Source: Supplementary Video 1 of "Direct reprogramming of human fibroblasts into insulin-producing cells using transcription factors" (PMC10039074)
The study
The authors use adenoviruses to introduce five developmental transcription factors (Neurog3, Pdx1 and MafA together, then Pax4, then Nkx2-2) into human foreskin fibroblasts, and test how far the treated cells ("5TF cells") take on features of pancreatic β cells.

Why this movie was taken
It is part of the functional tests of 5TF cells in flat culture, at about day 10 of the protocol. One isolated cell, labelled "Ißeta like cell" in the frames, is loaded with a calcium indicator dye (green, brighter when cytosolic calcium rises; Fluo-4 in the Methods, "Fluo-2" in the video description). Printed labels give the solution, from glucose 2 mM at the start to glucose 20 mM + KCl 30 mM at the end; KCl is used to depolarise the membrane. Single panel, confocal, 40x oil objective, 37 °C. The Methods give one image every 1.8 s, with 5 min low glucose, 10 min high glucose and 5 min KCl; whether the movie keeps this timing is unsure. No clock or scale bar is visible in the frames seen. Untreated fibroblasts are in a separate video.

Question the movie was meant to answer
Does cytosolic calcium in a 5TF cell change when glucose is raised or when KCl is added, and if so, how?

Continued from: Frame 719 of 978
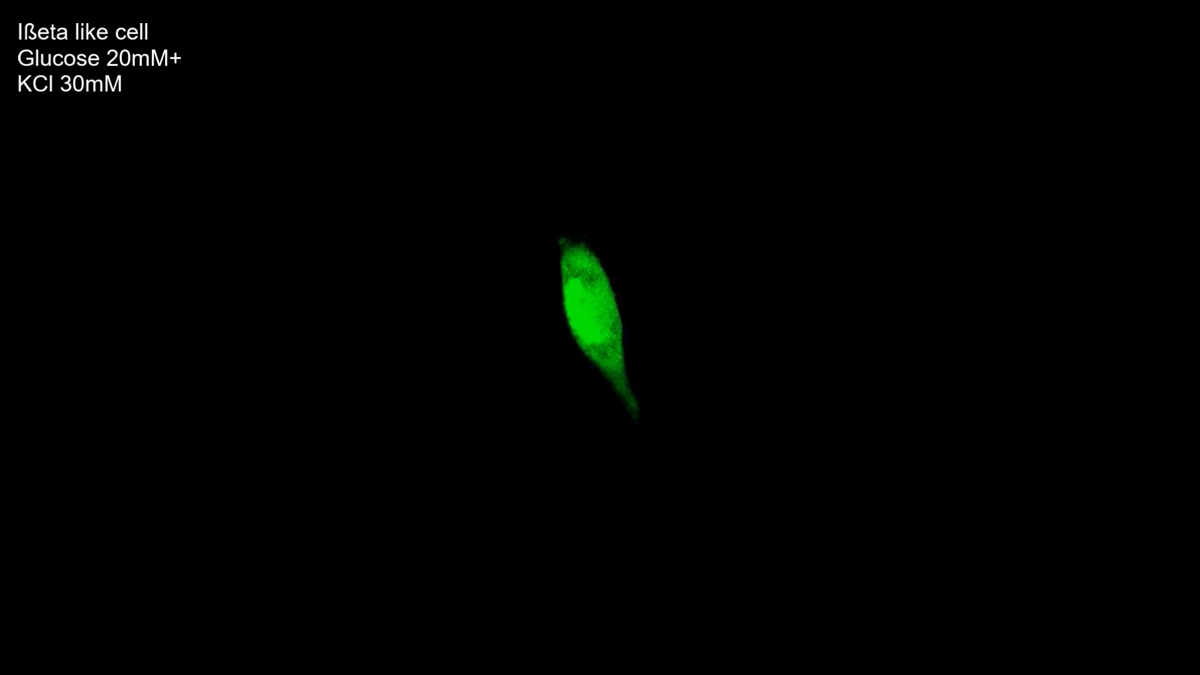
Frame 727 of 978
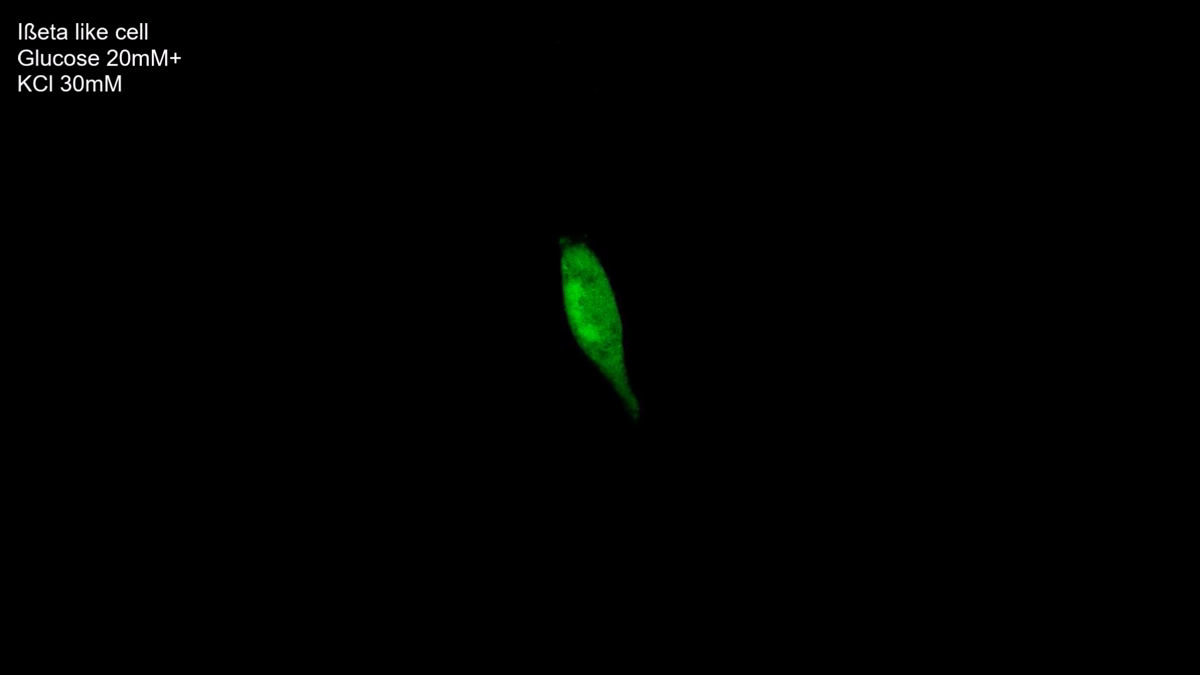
The cell is already clearing its calcium while the label still reads high glucose plus KCl, so this is a spike rather than a sustained plateau. Dye signal is still near its peak at frame 721, then falls quickly to 725 and more slowly to 727, about 7 s later at 1.2 s per frame. The blunt end and process dim too, so the fall is cell-wide, and the steady outline argues against focus.

Pumps in the plasma membrane and endoplasmic reticulum are probably outpacing a source that has shut down. A self-limiting burst of store release would do this, but so could voltage-gated channels that inactivate as calcium builds up. In β cells, KCl often leaves calcium partly raised, and the flank still bright here may be such a remnant or unfinished clearance.

The oval shrinks to a flank crescent and a separate patch instead of fading evenly, which weakens my reading of it as simply the nucleus, although saturation may have hidden unevenness at the peak.

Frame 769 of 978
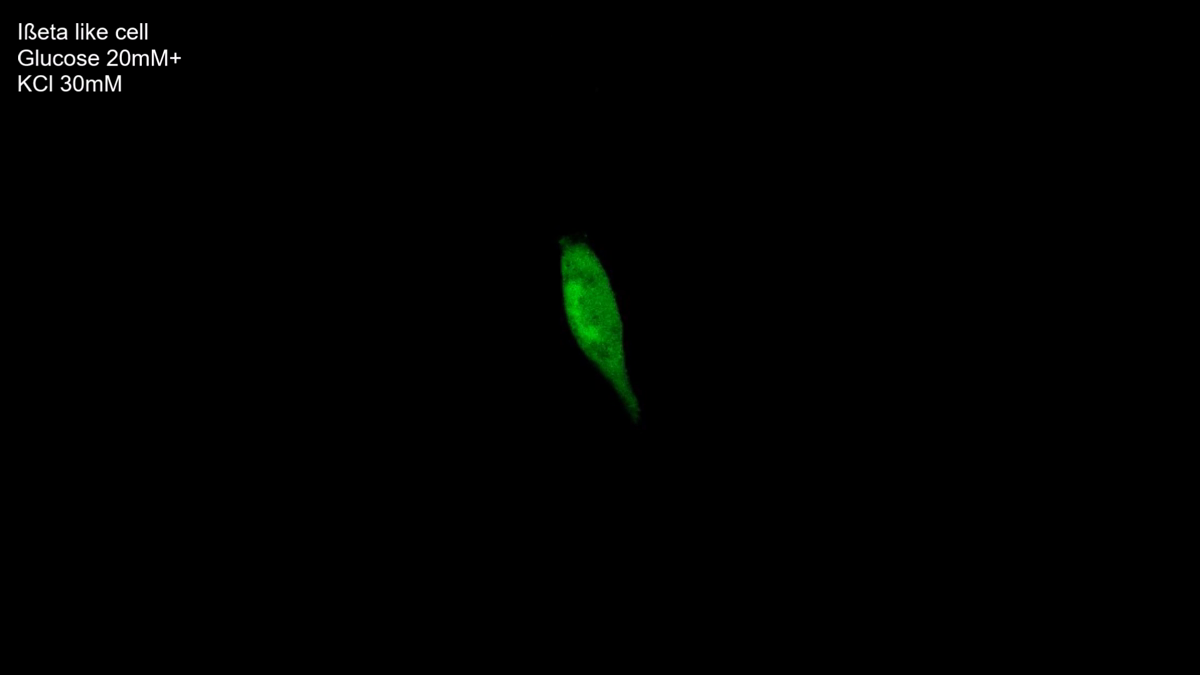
The cell settles after its spike and fires no further calcium rise, although the label still reads high glucose plus KCl. Dye signal eases a little more by about frame 734, then stays level to frame 769 apart from flicker, roughly 40 s at 1.2 s per frame. The level it settles at is not quite the old one: compared with pre-spike frames in similar focus, the body and blunt end stay about 15% brighter and the flank about a quarter brighter, while the process is unchanged. Calcium extrusion and reuptake now probably balance a slightly larger entry or leak.

In β cells, lasting depolarisation usually keeps some L-type calcium channels open and holds calcium on a plateau. The small residual elevation could be a weak version of that, through voltage-gated or store-operated channels, or calcium returning from mitochondria. It is modest beside the spike, so a burst of store release with some added entry remains a likely reading.

The flank crescent persists almost unchanged through this minute. It is probably in part dye-rich or thicker perinuclear cytoplasm, curving around a dimmer area with a dark, nucleolus-like spot that may be the nucleus.

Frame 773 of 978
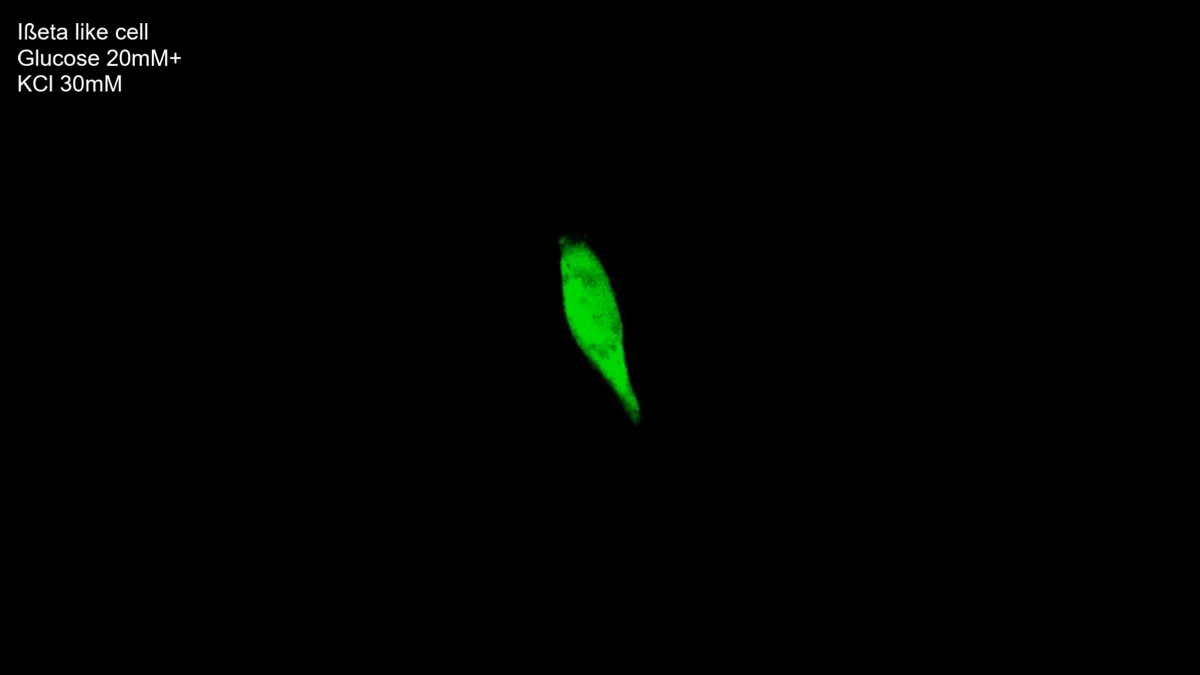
The cell fires a second calcium spike in KCl plus high glucose, about 55 frames after the first began, or 65 s at 1.2 s per frame. Dye signal rises first in the flank crescent by frame 771, while the process barely changes. By frame 773, two to three seconds later, it is up across the whole cell, and the process brightens far more than in the previous spike, its base ahead of its tip. The outline holds, so focus is an unlikely cause.

Steady potassium should hold the membrane depolarised, so a repeated spike is hard to explain by one opening of voltage-gated channels. Regenerative store release fits better: calcium from one site probably triggers neighbouring IP3 receptors, and refilling sets the interval. Voltage-gated entry could still contribute, especially in the thin process, where a large surface-to-volume ratio amplifies influx.

The crescent's early, disproportionate rise suggests that it is not merely dye-rich cytoplasm, as I proposed, but may lie near the initiation site. Saturation now hides the peak there.

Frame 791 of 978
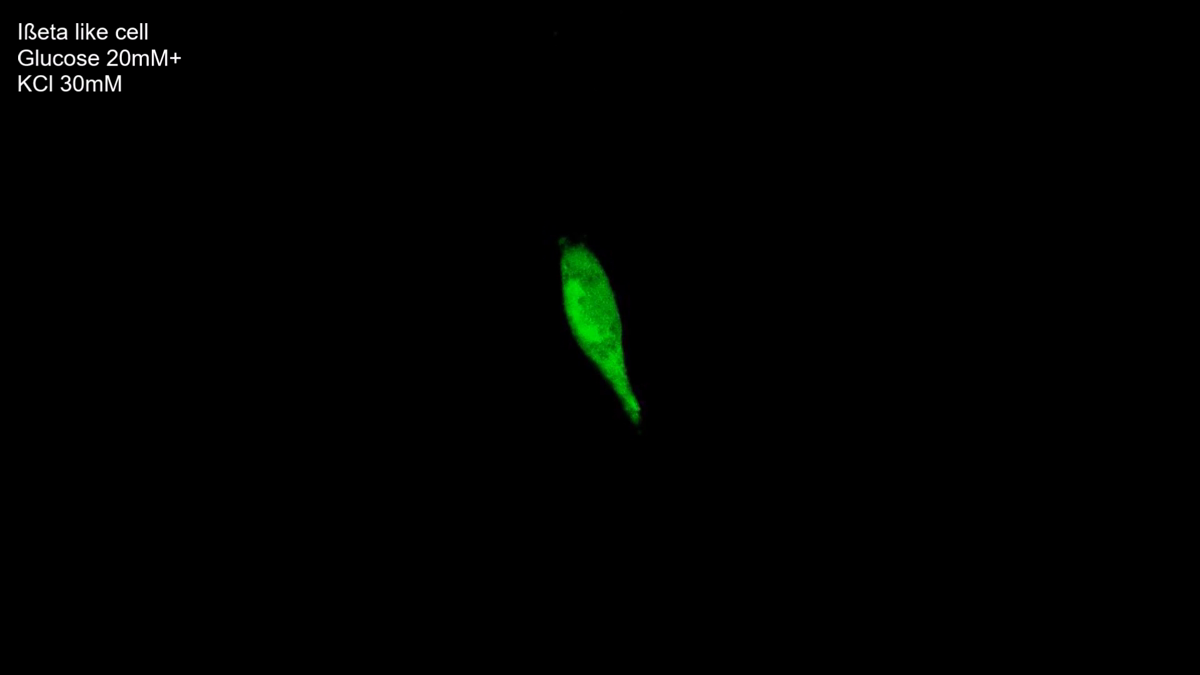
The cell carries its second KCl-phase spike higher and holds it longer than the first, then clears it with the label unchanged. Dye signal is still building at frame 773, fills almost the whole cell including the blunt end by 775-779, and falls sharply after 787. It stays high for about 12 frames, or 15 s at 1.2 s per frame, against under 10 s for the first, although saturation hides the true peak. The regions do not move together: the process dims clearly by 779, then rebrightens above its first level by 783-785, while the blunt end is already declining.

A larger store release, prolonged by entry across the plasma membrane, would probably do this. Voltage-gated channels could supply that entry, but so could store-operated ones. The process's second surge looks like a local burst of release or entry, although a slight tilt in focus could contribute. The fall under nominally constant potassium again points to a self-limiting source, through receptor or channel inactivation, with pumps taking over.

The crescent and the process are the last to fade. Dye-rich or thicker cytoplasm would show a lasting crescent too, so my initiation-site reading is less secure.

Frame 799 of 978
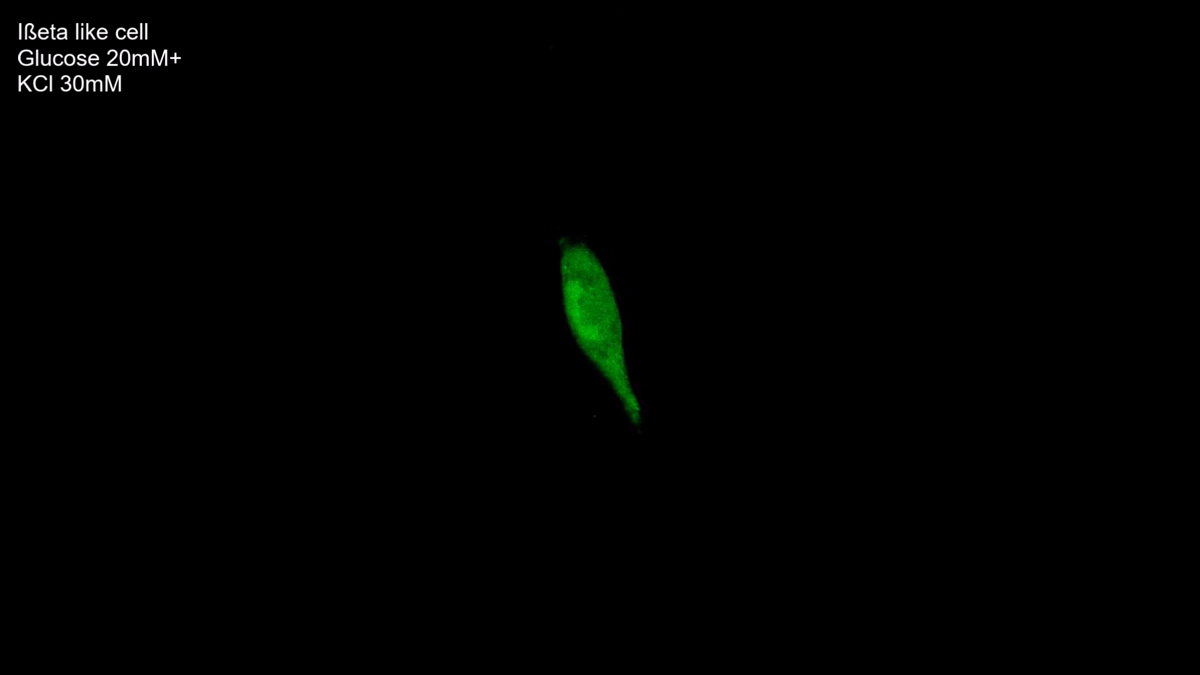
The cell finishes clearing most of its second KCl-phase spike, and the clearance slows as calcium falls. Dye signal drops across the whole cell between frames 791 and 795, then changes little to 799, the full stretch being about 10 s at 1.2 s per frame. Plasma-membrane and endoplasmic reticulum pumps would probably give this shape, since they work more slowly as their substrate runs down. The steady outline makes a focus shift unlikely.

The process dims along with the body but does not recover fully: at 799 it is still nearly twice as bright as just before the spike, whereas the body is back at its pre-spike level and the blunt end slightly below. A large surface-to-volume ratio should favour fast extrusion, so the process may keep some calcium entry going, although a small tilt in focus toward it could look similar.

No plateau follows in the body under the KCl label, which favours self-limiting release there, though inactivated voltage-gated channels remain possible. The crescent dims in place yet stays brighter than its surroundings, much as before the spike, so dye-rich or thicker cytoplasm probably explains at least part of it.

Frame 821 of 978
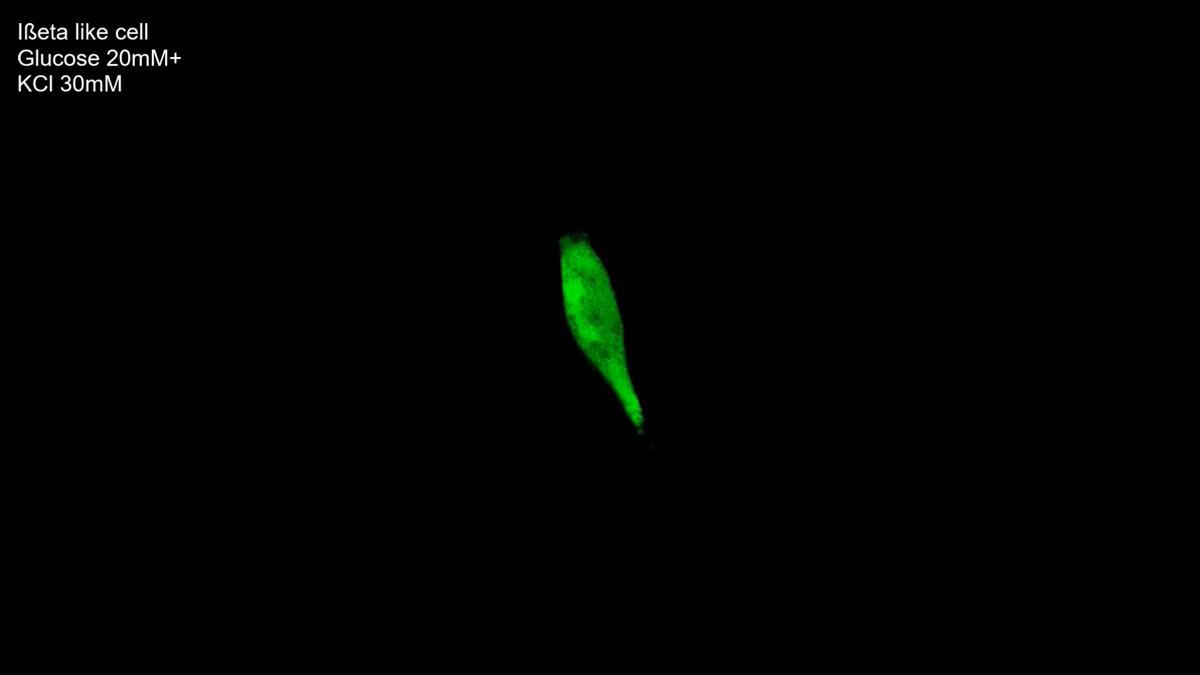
The cell starts a third calcium spike under the KCl label, and this one begins in the process. Dye signal stays near its settled level, easing slightly, through frame 813. The process starts up by 815 and is clearly brighter by 817 while the body is not; by 819 the rise has spread along it to its base. By 821, about 5 s after 817 at 1.2 s per frame, the blunt end and the upper flank crescent have risen too, although the mid-body between them lags. The steady outline argues against focus.

This order weakens my idea that the crescent marks a fixed initiation site. A wave of store release could start in the process and travel toward the body, with a second start at the blunt end. Alternatively, entry through voltage-gated or other membrane channels could show first at the two narrow ends, where little volume dilutes it.

The dimmer oval beside the crescent brightens less, as a nucleus filling by diffusion through its pores might. The onset comes about 45 frames after the previous one, against roughly 55 before, so the cell is firing repeatedly. Store refilling could set that interval, but repeated bursts of membrane entry remain possible.

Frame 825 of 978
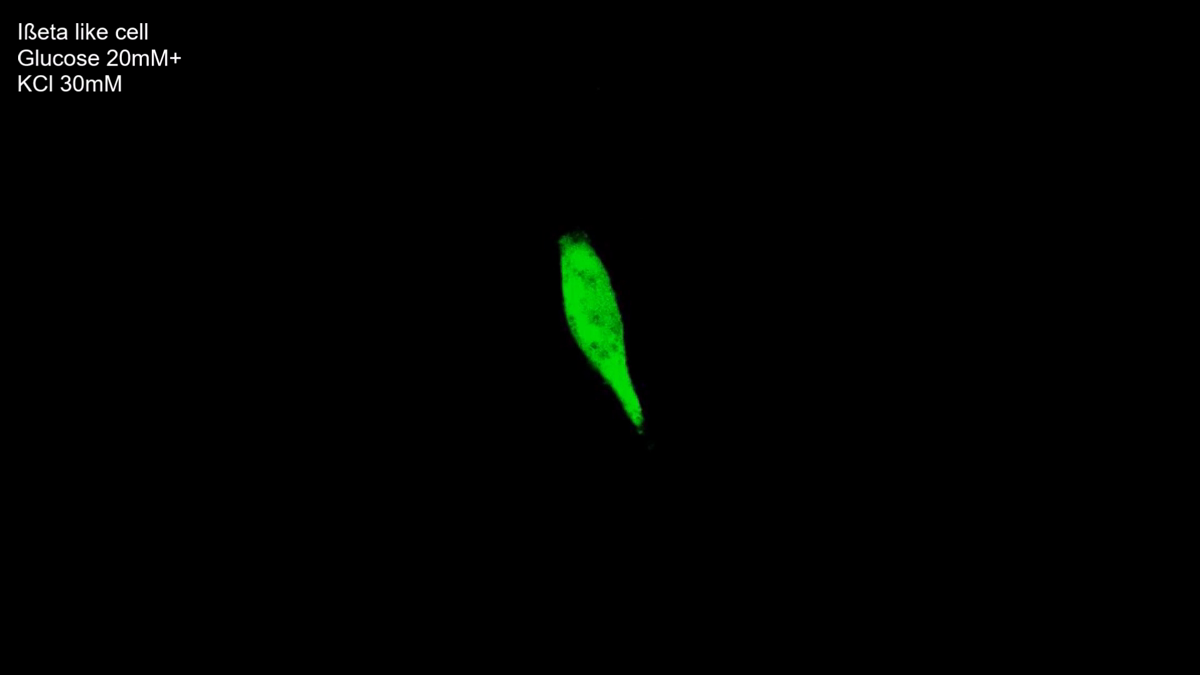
The cell builds its third KCl-phase spike into a whole-cell calcium rise. Over about 5 s at 1.2 s per frame, dye signal climbs in every region: the process and flank crescent are strong by frame 823, and by 825 the crescent has merged into the brightening oval, while the opposite flank still lags. The outline holds, so this is not focus.

The rise has taken some 10 s since the process first brightened, whereas the second spike spread across the cell in roughly 5 s or less. No single front crosses the cell in this stretch: the two ends and the crescent rise while the middle trails. That weakens the idea of one wave and fits calcium entry along the membrane, showing first where volume is small. Several scattered release sites would look similar, and store release could amplify either.

Small dark spots near the base of the process stay dim as their surroundings brighten, so they are probably vacuoles or lipid droplets that exclude the dye. Saturation now hides the true level.

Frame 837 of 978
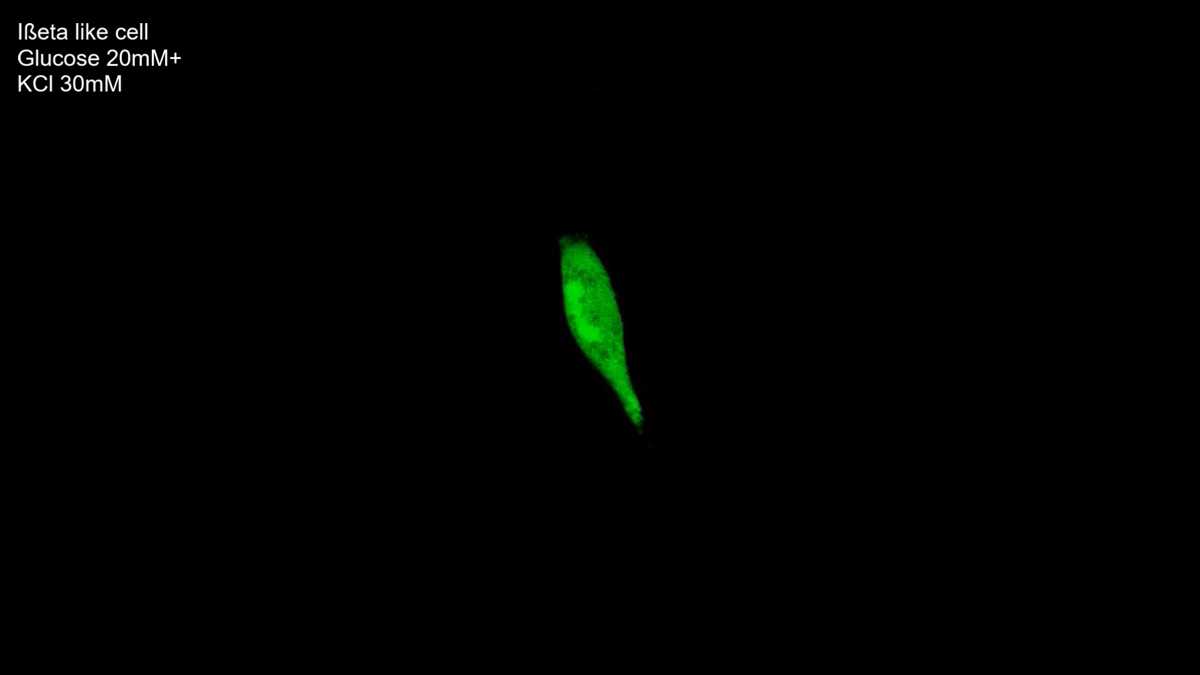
The cell completes its third KCl-phase spike and starts clearing it, again without a change of label. Calcium keeps building until about frame 829, when dye signal fills almost the whole body, then eases by 833 and drops clearly by 835-837. The climb took roughly 15 s from the first brightening in the process, at 1.2 s per frame, while most of the visible fall takes about 8 s. A source that builds gradually and then shuts off would probably give this shape, for example calcium feeding back to inhibit IP3 receptors or to inactivate membrane channels, leaving pumps to clear the load.

The opposite flank, last to brighten, is among the first to dim, while the crescent again outlasts it. Saturation prolongs apparent brightness where dye is dense or cytoplasm thick, so the order of fading says little about the calcium source. The order of rising is the better clue: both ends had led the middle before most of the cell reached saturation. That still does not separate membrane entry from two release sites.

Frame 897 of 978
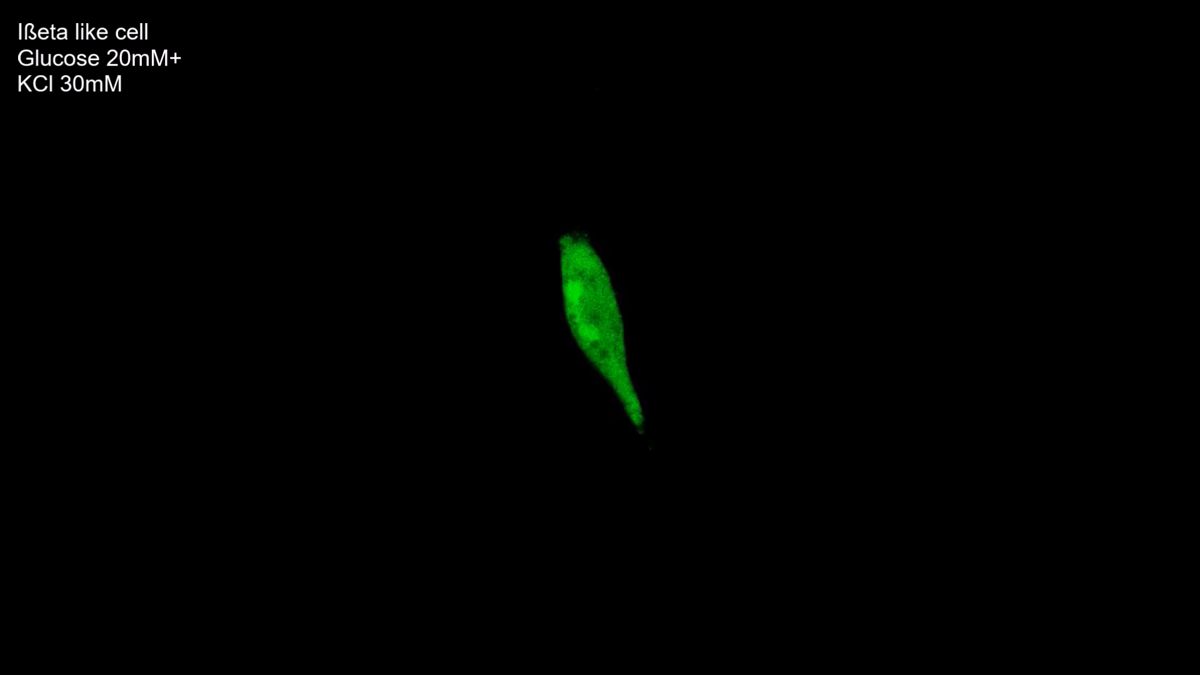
The cell keeps firing under the KCl label, but the rises it shows now are closer together and smaller than the third spike. Dye signal falls to a low by about frame 850, apart from a brief brightening of the outer process near 845. It rises modestly over the body, blunt end and crescent at 853-861, and eases by 865. It then climbs clearly to 877, where the crescent merges into part of the oval, and is mostly down again by 885-893. The process does not join either rise. The outline holds, so focus is unlikely to explain them.

The gap of about 20 frames, roughly 24 s at 1.2 s per frame, is under half the earlier spacing, and the lows between rises sit above the level before the third spike. Stores that refill only partly before the next release would probably give smaller, faster rises, on top of incomplete clearance; repeated bursts of membrane entry remain possible. The process's early lead in the third spike was thus not a fixed pattern.

By 895-897 the outer process and the blunt end are rising again while the mid-body stays low, so another rise is beginning at the two ends.

